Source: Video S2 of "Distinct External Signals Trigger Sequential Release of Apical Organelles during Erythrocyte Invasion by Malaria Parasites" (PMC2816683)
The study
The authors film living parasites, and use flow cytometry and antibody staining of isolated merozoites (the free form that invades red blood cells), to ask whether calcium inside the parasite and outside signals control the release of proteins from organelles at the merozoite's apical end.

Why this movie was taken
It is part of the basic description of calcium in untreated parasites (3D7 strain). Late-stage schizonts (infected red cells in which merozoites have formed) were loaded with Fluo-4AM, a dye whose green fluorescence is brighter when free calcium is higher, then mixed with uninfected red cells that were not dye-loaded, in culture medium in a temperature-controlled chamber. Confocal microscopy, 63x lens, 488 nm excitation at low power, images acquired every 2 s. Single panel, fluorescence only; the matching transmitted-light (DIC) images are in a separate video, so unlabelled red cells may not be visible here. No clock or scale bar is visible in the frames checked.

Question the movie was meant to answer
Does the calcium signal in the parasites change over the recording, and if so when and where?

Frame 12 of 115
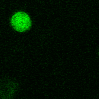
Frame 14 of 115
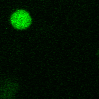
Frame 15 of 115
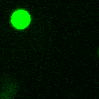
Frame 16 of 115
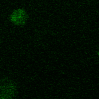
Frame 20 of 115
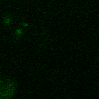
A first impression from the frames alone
Most dye signal is lost one step before the brood scatters. After the flash the signal drops well below the original resting level and does not recover, while the merozoites stay clustered in frames 16 and 17. Calcium pumping should return the signal towards rest, so loss of dye through permeable host and vacuole membranes is the better reading. This suggests a sequence of influx, then large-solute leakage, then opening and scatter, each separated by seconds. The apparent end of the calcium pulse may therefore reflect dye loss rather than calcium recovery.

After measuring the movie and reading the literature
Calcium dye escapes just before parasites scatter
In the one infected red cell filmed, about three quarters of the dye signal vanished right after a bright calcium flash while the young parasites were still held together, so the end of the flash is best read as dye leaking out, as another group reported in 2013.

The test that would settle this, a calcium-insensitive dye in the same cell, does not exist for this recording. Everything below concerns one rupturing schizont, one of one.

A late schizont loaded with Fluo-4 glows across the whole infected red cell, flashes for one frame and then loses most of its light. The first reader proposed escape of dye rather than recovery of calcium.

The drop is real. Summed signal is steady for fourteen frames, rises at least 1.5-fold in frame 15 (clipped), falls to 0.26 and 0.25 of rest in frames 16 and 17, and never exceeds 0.29 afterwards. Core brightness also falls to a quarter, and a neighbouring cell is unchanged, which argues against laser, gain or general bleaching.

The transmitted-light movie of the same cell argues against a focus jump. In frame 15 the host outline is whole. In frames 16 and 17 the merozoites are sharp and still grouped inside a thin pale ring, and the first leaves in frame 18. The signal that filled the host cell is gone while the brood is still in place. That the ring is the host ghost, and that the lost light is dye, are inferences.

In frame 15 alone the surroundings also brighten, by 1.9 grey levels over a wide area, the highest of 115 frames. This could be escaped dye. Three measurements speak against a confident reading: the rise is uneven, it is as strong over a red cell as over medium, and a flash amplitude of up to several-fold cannot be excluded once the cell radius is allowed to shrink, so glare remains possible. If it is dye, influx and escape fall within one two-second scan. The reader's separate influx and leakage steps are therefore unresolved; loss before scatter is supported.

The source paper's Figure 1 prints the flash at 28 s and next shows 80 s, skipping the loss. Its supplementary traces follow merozoites, not the schizont, and the text read deals with free merozoites. Both other movies are views of this same event, so repetition cannot be tested.

The explanation is already in print. Glushakova and colleagues (PMC3564835) saw pre-egress Fluo-4 spikes in 10 of 14 recordings and none in three without external calcium, and describe drops to background as leakage of Fluo-4 after membrane poration but before rupture. This movie is one more example. By inference, the falling phase of this flash should not be read as calcium recovery. Only the faint rise outside the cell might be new, and it rests on one frame. A calcium-insensitive co-loaded dye imaged at sub-second intervals would decide it.

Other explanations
1. True calcium recovery in merozoites: does not itself explain a fall to a quarter of rest with no recovery, or loss of the host-wide disc. May contribute to merozoite dimming, untested. About 7% as main cause.
2. Focus jump: merozoites and pigment are sharp in DIC frames 16-17, neighbour steady. About 2%.
3. Bleaching, gain or splice: neighbour steady, DIC continuous. About 1%.
4. Separated merozoites giving less overlapping light than a packed cell: can lower the core reading, but the whole-field sum also falls, about 72,000 to 29,600. Out-of-plane loss could add. About 2%.
5. Sudden tear rather than small pores: a version of the favoured reading, not distinguishable here.
For the rise outside the cell: glare or out-of-focus light from the flash. Before the flash the bright cell adds no measurable light there (pre minus post -0.125, SE 0.057, though post frames contain merozoites). Allowing 0.2 levels, a rise of 1.88 needs a flash roughly 9-fold brighter. My first edge reading gave 1.8x, but it assumes an unchanged radius: fits with a free radius give 2.5x to about 5x, and 7x at radius 8 px, which fits worse. So the margin against glare is smaller than I first reported. Escaped dye about 65%, glare or out-of-focus light about 35%.

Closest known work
PMC3564835 (Glushakova 2013; passages opened). Same: Fluo-4 AM schizonts, LSM 510 confocal, spike 0.98-10.63 s before egress in 10 of 14 recordings, then 'sharp ... or steady ... drops in fluorescence to the background level reflecting leakage of Fluo-4 from erythrocytes following membrane poration but before membrane rupture'. It cites the source paper. Different: the passages read do not mention fluorescence outside the cell in the flash frame; its figures could not be viewed. That faint rise is all that might be new.
PMC13183284 (2026; passages opened): vacuole membrane ruptures before the red cell membrane, with other reporters; no dye-loss claim in passages read.
PMC5612957 (opening of abstract only): red cell membrane perforated shortly before egress; not opened.
PMC2816683: source paper, opened.

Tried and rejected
Radial 1/r diffusion reading: excess times radius is roughly constant at r 24-60 px, but the rise is uneven by direction, so no rate is claimed. Scan-order test: upper right unchanged (z 0.4) but a patch directly above the cell, scanned earlier, rises 2.14 (z 4.4); inconclusive. Flash amplitude: an unconstrained clipped fit failed; with fixed blur it depends on radius, 1.5x to 7x. Measuring the DIC radius automatically failed because it merged with the adjacent cell. Near-cell medium (r 15-35) is unusable owing to drift (SD 2.94, z 0.4).

